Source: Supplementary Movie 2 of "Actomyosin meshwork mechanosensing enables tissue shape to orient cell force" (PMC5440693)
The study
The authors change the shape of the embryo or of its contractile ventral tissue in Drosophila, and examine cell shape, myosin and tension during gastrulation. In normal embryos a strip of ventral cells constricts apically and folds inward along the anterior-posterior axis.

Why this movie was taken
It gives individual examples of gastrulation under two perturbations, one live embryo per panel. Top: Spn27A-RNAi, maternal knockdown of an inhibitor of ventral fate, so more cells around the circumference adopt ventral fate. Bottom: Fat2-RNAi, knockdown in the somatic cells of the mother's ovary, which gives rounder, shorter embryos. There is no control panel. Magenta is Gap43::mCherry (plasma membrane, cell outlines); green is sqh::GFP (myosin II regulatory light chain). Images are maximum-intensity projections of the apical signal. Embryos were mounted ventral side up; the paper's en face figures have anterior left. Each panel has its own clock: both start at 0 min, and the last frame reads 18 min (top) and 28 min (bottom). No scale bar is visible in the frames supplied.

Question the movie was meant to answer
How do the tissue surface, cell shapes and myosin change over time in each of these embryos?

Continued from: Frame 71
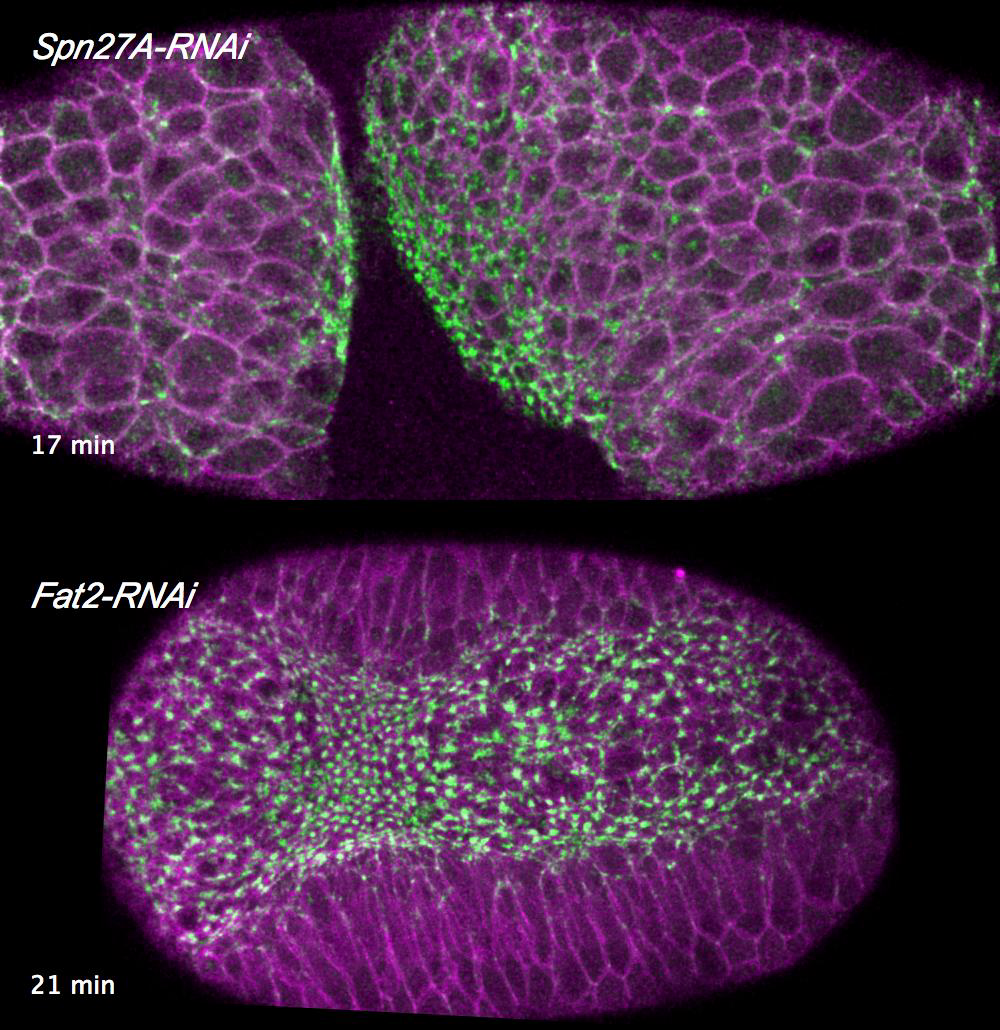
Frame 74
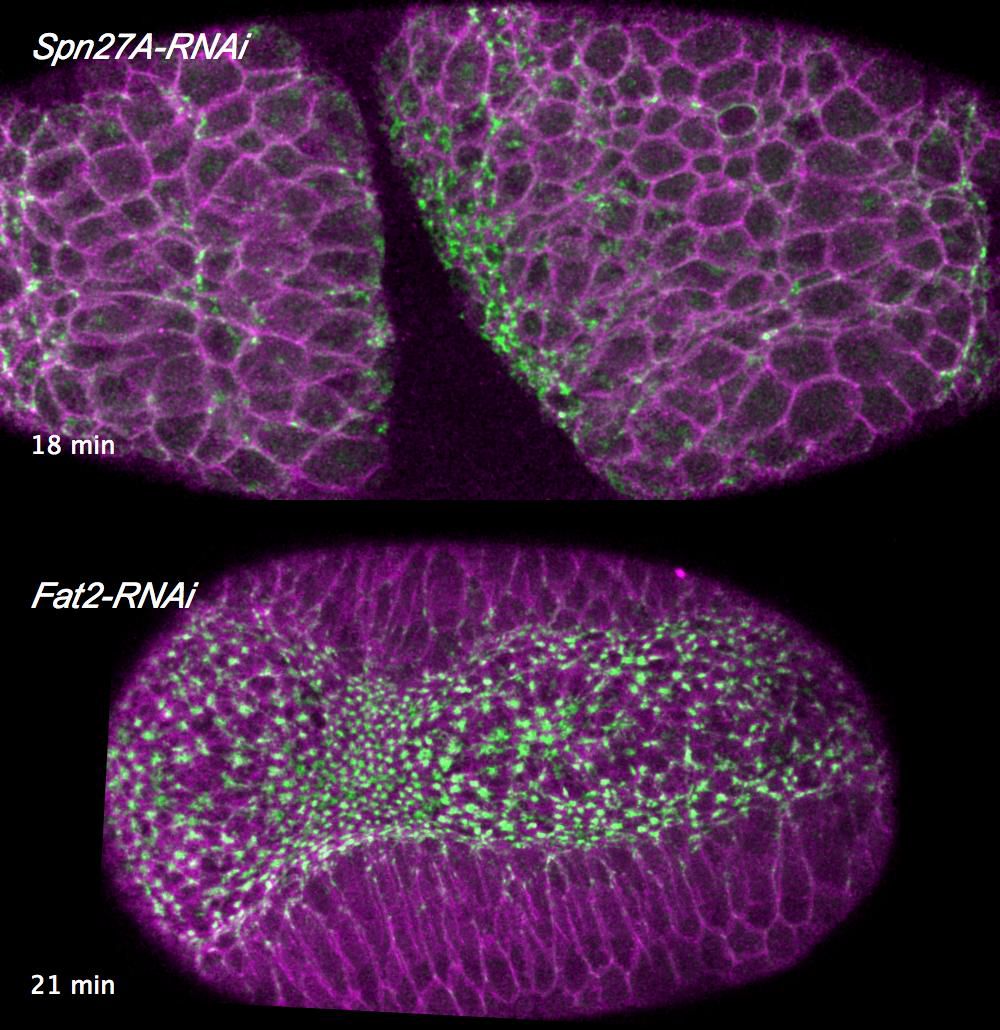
The Spn27A embryo keeps feeding its surface into the cleft from both sides. Anterior cells move toward the cleft about twice as fast as its lip does, so cells reach the edge and leave the apical projection. In mid-embryo the posterior lip recedes while the tissue behind it shifts anteriorly, and its zone of crowded, myosin-rich apices shrinks to about half its width. On the flank that notched first, both lips approach and the wide gap narrows by about a third, so the cleft is becoming more even around the circumference. Such flow over both lips supports infolding rather than tearing. The anterior rim loses most of its myosin line within a minute as larger, sqh-poorer cells arrive, so the line was probably the trailing edge of contracted cells being carried inward, not a stable cable. These incoming cells are weakly myosin-labelled, so they are probably being pulled in by tissue already inside, though local myosin loss is possible.

The Fat2 embryo barely changes in under a minute. Myosin aligns slightly more smoothly along one margin beside taut lateral cells, and the sheet remains unfolded, so contraction still continues without buckling.

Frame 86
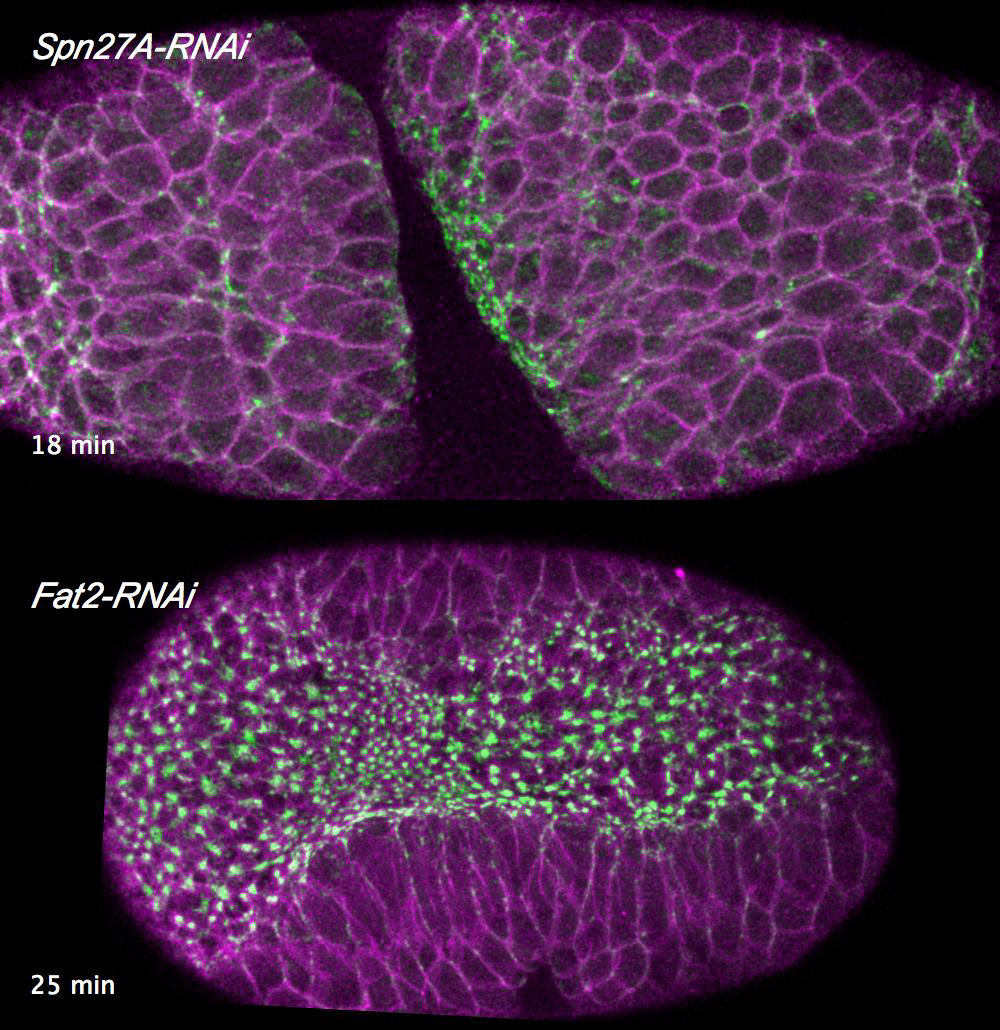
The Fat2 embryo keeps up its contraction but still cannot turn it into a lengthwise fold. Over about four minutes its trunk surface slides posteriorly, by about 6% of embryo length behind the waist and less along both flanks, while anterior tissue hardly moves. The surface is therefore lengthening, probably under a pull from around the posterior pole, which works against gathering it into a midline fold. The margin on one side moves toward the midline, as its myosin condenses into a smoother, brighter line beside the waist, probably because taut lateral cells resist the pull there. The opposite margin becomes ragged as some adjoining lateral cells lose their slender form and widen, perhaps through relaxation, being pulled unevenly, or early mitotic rounding. Posterior to the waist, a bright cluster of foci disperses into separate spots on still-large apices, so pulling is being redistributed rather than focused on a midline. From about 24 min a small notch opens far laterally, with nearby cells converging on it. It may be a local infolding outside the contractile domain, but its depth is unseen.

In the Spn27A embryo, the anterior lip advances a little farther and the posterior myosin-rich zone thins in one last frame, consistent with continued inflow. Its recording then ends, so its later stillness is not biological arrest.

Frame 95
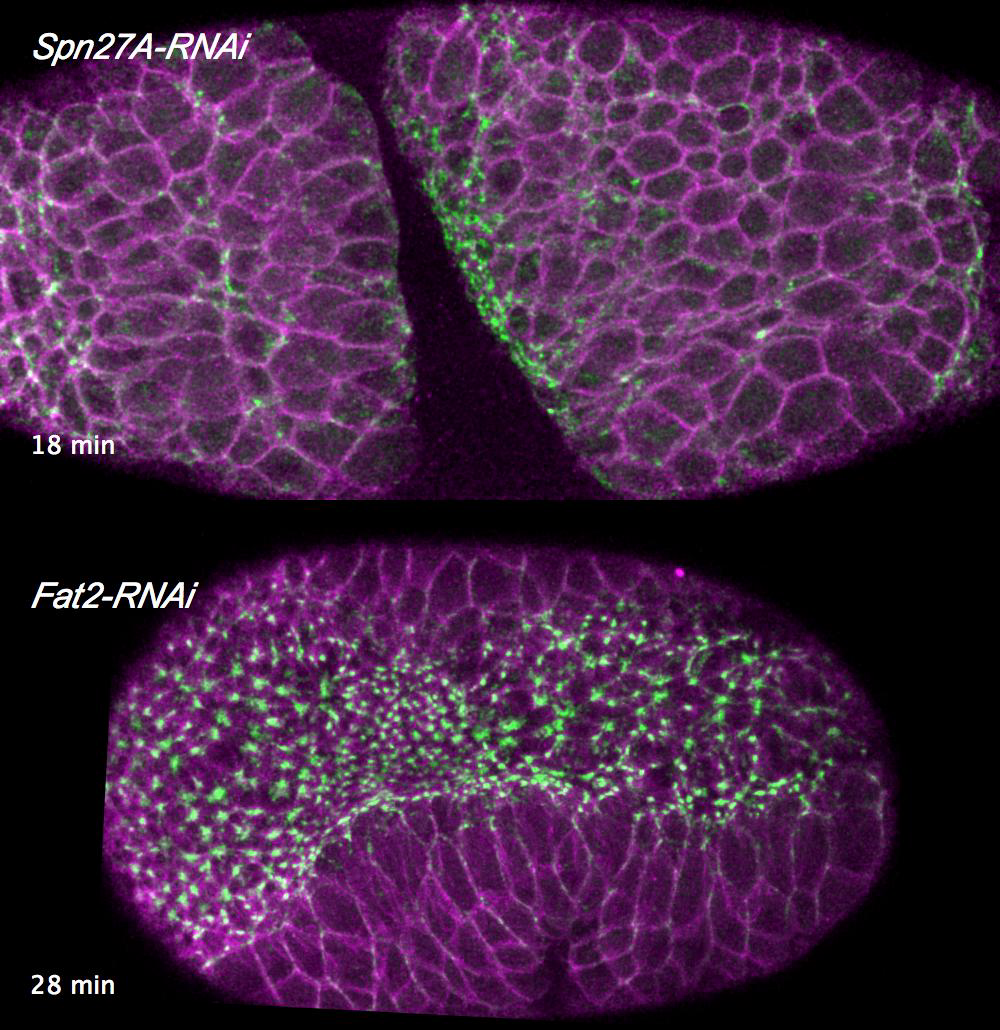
The Fat2 embryo ends its recording still under apical contraction but without a lengthwise furrow, about 25 min after myosin foci first appeared. One margin continues toward the midline, while the flank opposite moves slightly away, so the surface partly shifts sideways as a sheet and the domain narrows only a little. Posterior flow continues without slowing. The waist keeps small apices with one sqh spot each, while posteriorly the foci thin out and link into strands and partial rings around large apices. Contractile cells there are probably pulling on one another through their junctions, stretching some as others shorten, so myosin activity does not become net inward bending.

Many slender lateral cells become wider on both flanks, so the loss of taut shape is no longer confined to one side. Relaxation, lengthwise stretching as the surface extends, early mitotic rounding or wider cells flowing in from the sides could each explain this. The lateral notch narrows to a slit rather than spreading, which argues against it seeding a major fold.

Together, the two embryos are consistent with tissue and embryo shape steering where contraction becomes folding, but single embryos cannot prove it: in a companion movie of the same study, another Spn27A and another Fat2 embryo did fold lengthwise. The Spn27A panel is only holding its final frame.

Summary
Ventral cells of the Drosophila blastoderm pull with apical myosin II through shared junctions, so tissue geometry can affect which cells shorten and where the sheet bends. Both embryos began as sheets of similar apices, and sqh foci appeared at about 2–3 min.

In the Spn27A-RNAi embryo, myosin reached both visible flanks. A flank notch formed at 5–6 min and spread, and a mid-embryo belt contracted while cells on either side stretched lengthwise and moved toward it (5–11 min). From 12–13 min tissue near the poles moved back outward. Around 16–17 min the belt's anterior half abruptly left the apical projection along a circumferential cleft. Tissue moved in over both lips until recording ended at 18 min.

In the Fat2-RNAi embryo, myosin filled a bounded ventral domain, drawing in lateral and posterior cells by 9 min. Posterior tissue then reversed and flowed toward the pole until the end. Foci consolidated by 15 min, and a waist of small apices formed by 19 min. Myosin then aligned along the margins and lateral cells widened (25–28 min), but no lengthwise furrow appeared.

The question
The movie answers it clearly for surface, cell shape and myosin in these two embryos, but only partly for mechanism. In the Spn27A embryo, widespread foci precede lengthwise stretching (7–13 min), then a circumferential cleft opens, with rounder, larger apices on either side (17–18 min). In the Fat2 embryo, constriction first draws in neighbours along both axes (to 9 min), then acts across the domain while the surface lengthens posteriorly (from 12 min). It becomes uneven, with a waist and enlarged apices elsewhere (19–28 min), without a visible furrow. The shallow projection hides depth and tension is not measured. Single embryos cannot establish that geometry causes these differences: in a companion movie of the study, a control had folded lengthwise by about 7 min, and another Spn27A and another Fat2 embryo also folded lengthwise, at about 11–13 min. The failures here are therefore examples, not fixed outcomes.

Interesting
First, the Spn27A cleft grew from a one-sided notch visible about ten minutes earlier, on the flank where foci were first most numerous. Local differences in contractility or curvature may choose the fold site (moderately confident). Many embryos could be imaged all round by light sheet, and optogenetic Rho activation or inhibition could try to move the site.

Second, both embryos show pull from outside the contracting tissue: Spn27A ends drift outward before the collapse, and Fat2 posterior tissue flows toward the pole as its apices enlarge. In normal embryos posterior gut infolding pulls the trunk (PMC4636290), so it may compete with ventral folding here (moderate to low confidence); relaxation and mitotic rounding could also enlarge apices. Blocking posterior infolding, a histone marker and string mutants lacking these mitoses would separate them.

Third, Fat2 myosin forms single spots in small waist apices, but strands and partial rings around larger ones, and a line along one margin. Myosin arrangement may follow local tension, apical size or weakened junction attachment (low confidence); the same study reports myosin rings after lengthwise tension is cut in control embryos. Directional laser cuts, E-cadherin imaging and tracking of individual cells could test this.

